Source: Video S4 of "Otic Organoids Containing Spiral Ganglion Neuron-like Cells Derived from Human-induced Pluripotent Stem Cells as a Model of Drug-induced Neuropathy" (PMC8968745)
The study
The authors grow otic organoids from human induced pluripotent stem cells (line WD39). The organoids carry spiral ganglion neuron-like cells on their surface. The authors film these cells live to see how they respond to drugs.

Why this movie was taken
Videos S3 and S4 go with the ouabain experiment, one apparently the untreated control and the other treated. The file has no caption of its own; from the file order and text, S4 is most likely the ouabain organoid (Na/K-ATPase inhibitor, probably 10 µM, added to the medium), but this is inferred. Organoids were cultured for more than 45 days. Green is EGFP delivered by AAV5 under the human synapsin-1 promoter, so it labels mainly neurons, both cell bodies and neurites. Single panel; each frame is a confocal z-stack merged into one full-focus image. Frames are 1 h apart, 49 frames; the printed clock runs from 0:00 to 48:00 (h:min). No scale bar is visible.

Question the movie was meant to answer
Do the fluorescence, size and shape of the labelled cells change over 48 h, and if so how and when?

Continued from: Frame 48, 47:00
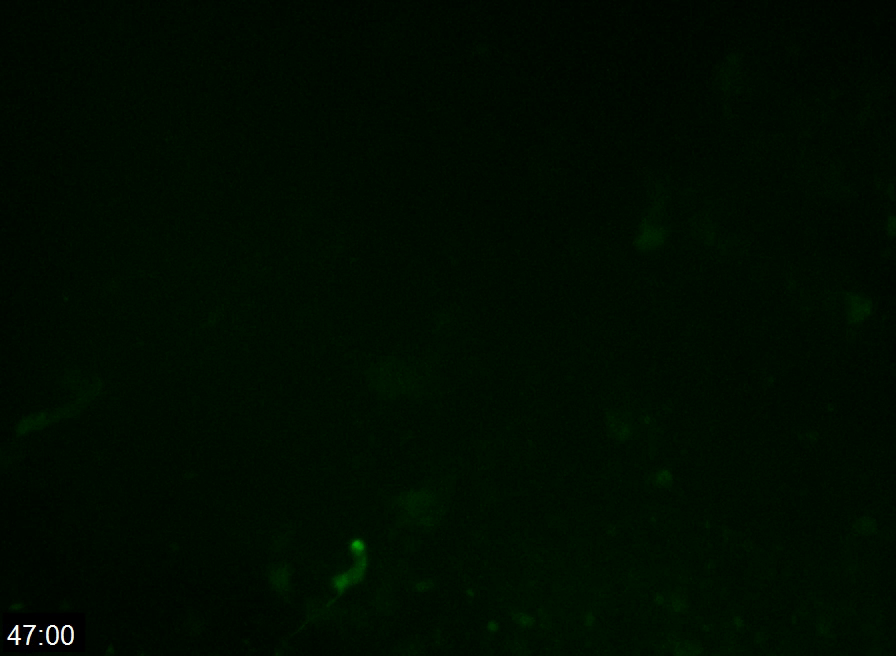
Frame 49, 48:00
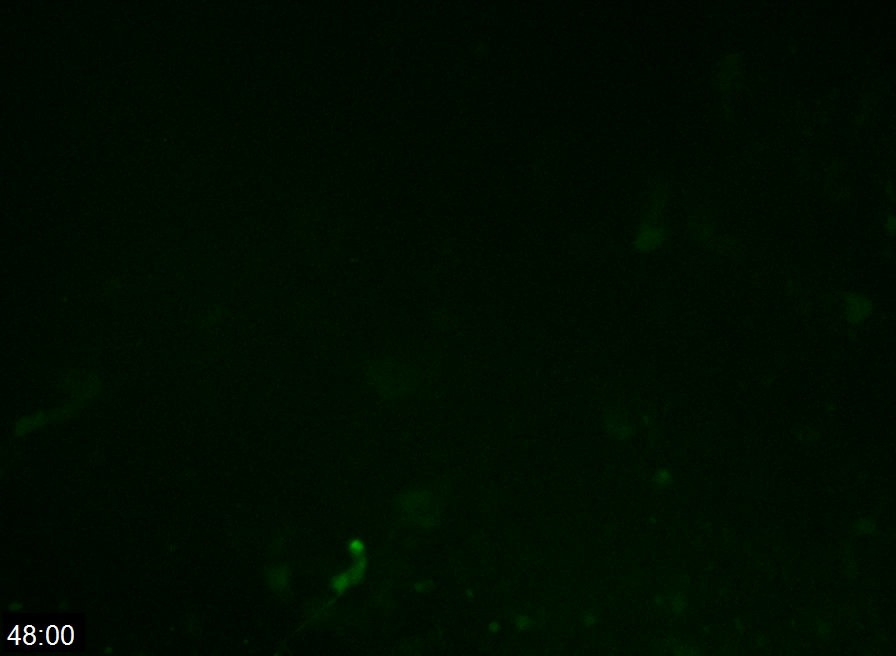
The neurons did not visibly change in the last hour. The curved neuron near the lower edge keeps its small bright round body and thin process, the bipolar neuron remains a faint, unbroken strand, and the deep somata stay dim but in place, with differences no larger than hourly flicker.

Over 48 hours, EGFP falls gradually in most neurons that stay in view, without a wave of abrupt lysis. Size and shape change unevenly. The pear-shaped and far-edge neurons swell by over half in outlined area within 2 hours, and only the first returns to near its starting size. The bipolar neuron blunts by about 5:00, forms its knob by 8:00, then thins and becomes beaded between 29:00 and 35:00. The round body near the lower edge condenses slowly to half its diameter by about 40:00. Swelling, then shrinkage and slow degeneration, is a plausible course for ion imbalance after pump block, but bleaching, focus drift and tissue stretch contribute unknown shares. In the companion recording, which may be the untreated control, measured neurons do not swell as much early on and fade much less, although one there also condenses and is lost. Attributing the changes to ouabain needs confirmed treatment and a viability or calcium marker.

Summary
These spiral ganglion-like neurons normally rely on the Na/K-ATPase to hold membrane potential, volume and, indirectly, calcium. Ouabain would block it, but treatment here is inferred. At 0:00, cytosolic EGFP fills angular or tapered somata and fine neurites. By 2:00 the pear-shaped and far-edge neurons cover over one and a half times their starting area, with total EGFP nearly unchanged, as expected if sodium, chloride and water enter. The pear-shaped cell recovers by about 12:00; the far-edge cell does not. The organoid margin spreads outward meanwhile, fastest in the first hour and slowing steadily, carrying the brightest neuron out of view. The bipolar neuron blunts by 5:00–6:00, forms a knob by about 8:00, thins at its waist by 29:00, and dims and beads from 32:00 to 35:00. By 48:00 it is a faint, unbroken strand. Near the lower edge, a round body condenses to half its early diameter. Most other neurons fade in place. I saw no wave of abrupt lysis, so any injury was slow and uneven.

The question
Largely yes for what and when; not for why. Fluorescence falls in most neurons that stay in view: modestly by 18:00, sharply between 21:00 and 24:00, and to roughly a tenth to a sixth of the starting peak in three well-tracked somata by 48:00. Part of this is optical: the 21:00–24:00 loss is graded across the field and comes with a whole-field shift, and dips at 3:00, 24:00, 27:00, 42:00 and 47:00 also occur in the companion recording. Size changes early: several bright somata broaden by 2:00, too strongly at the far edge for the small local tissue stretch to explain. It changes again later, when the lower round body shrinks between about 6:00 and 40:00. Shape changes include thinning of fine processes (0:00 versus 3:00), remodelling and beading of the bipolar neuron (3:00, 18:00, 35:00) and fraying of the far-edge neuron from about 29:00. In the companion recording, possibly the control, measured somata swell less and fade much less, and one neuron shows a longer, brighter neurite, but one cell there also condenses and is lost. Without confirmed treatment and a viability marker, the movie cannot attribute the changes to ouabain or prove death.

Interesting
1. The round body of the curved neuron near the lower edge stays bright because it condenses: diameter halves between about 5:00 and 40:00, while most of its EGFP remains. Ouabain shrinks rat spiral ganglion neurons (PMC3818842), so this may be slow degeneration, although its thin process, visible from about 5:00, persists. Confidence is high in the shrinkage, low in its meaning. Test with nuclear dye, annexin V, caspase reporters and z-resolved volumes.

2. The bipolar neuron remodels in stages: knob by 8:00, a long plateau, then neck thinning and beading at 29:00–35:00. An early cytoskeletal injury may precede delayed degeneration. Confidence is high in the sequence, low in the mechanism. Test with tubulin and calcium reporters, washout and caspase inhibition.

3. The pear-shaped neuron swells by 2:00 and recovers by about 12:00, as human glioblastoma cells do in ouabain over a somewhat slower course (PMC4190379), where raised external potassium prevents the later volume loss. Confidence is moderate in the swelling, because flattening can mimic it. Test with z-resolved volume in raised potassium.

4. A compact oval cell travels past stationary neurons from about 23:00 to 30:00. It may be an immature neuron or a non-neuronal cell with leaky promoter activity, implying working actin and ATP. Confidence in directed movement is moderate, in identity low. Test with neuronal, glial and macrophage markers plus actin inhibition.

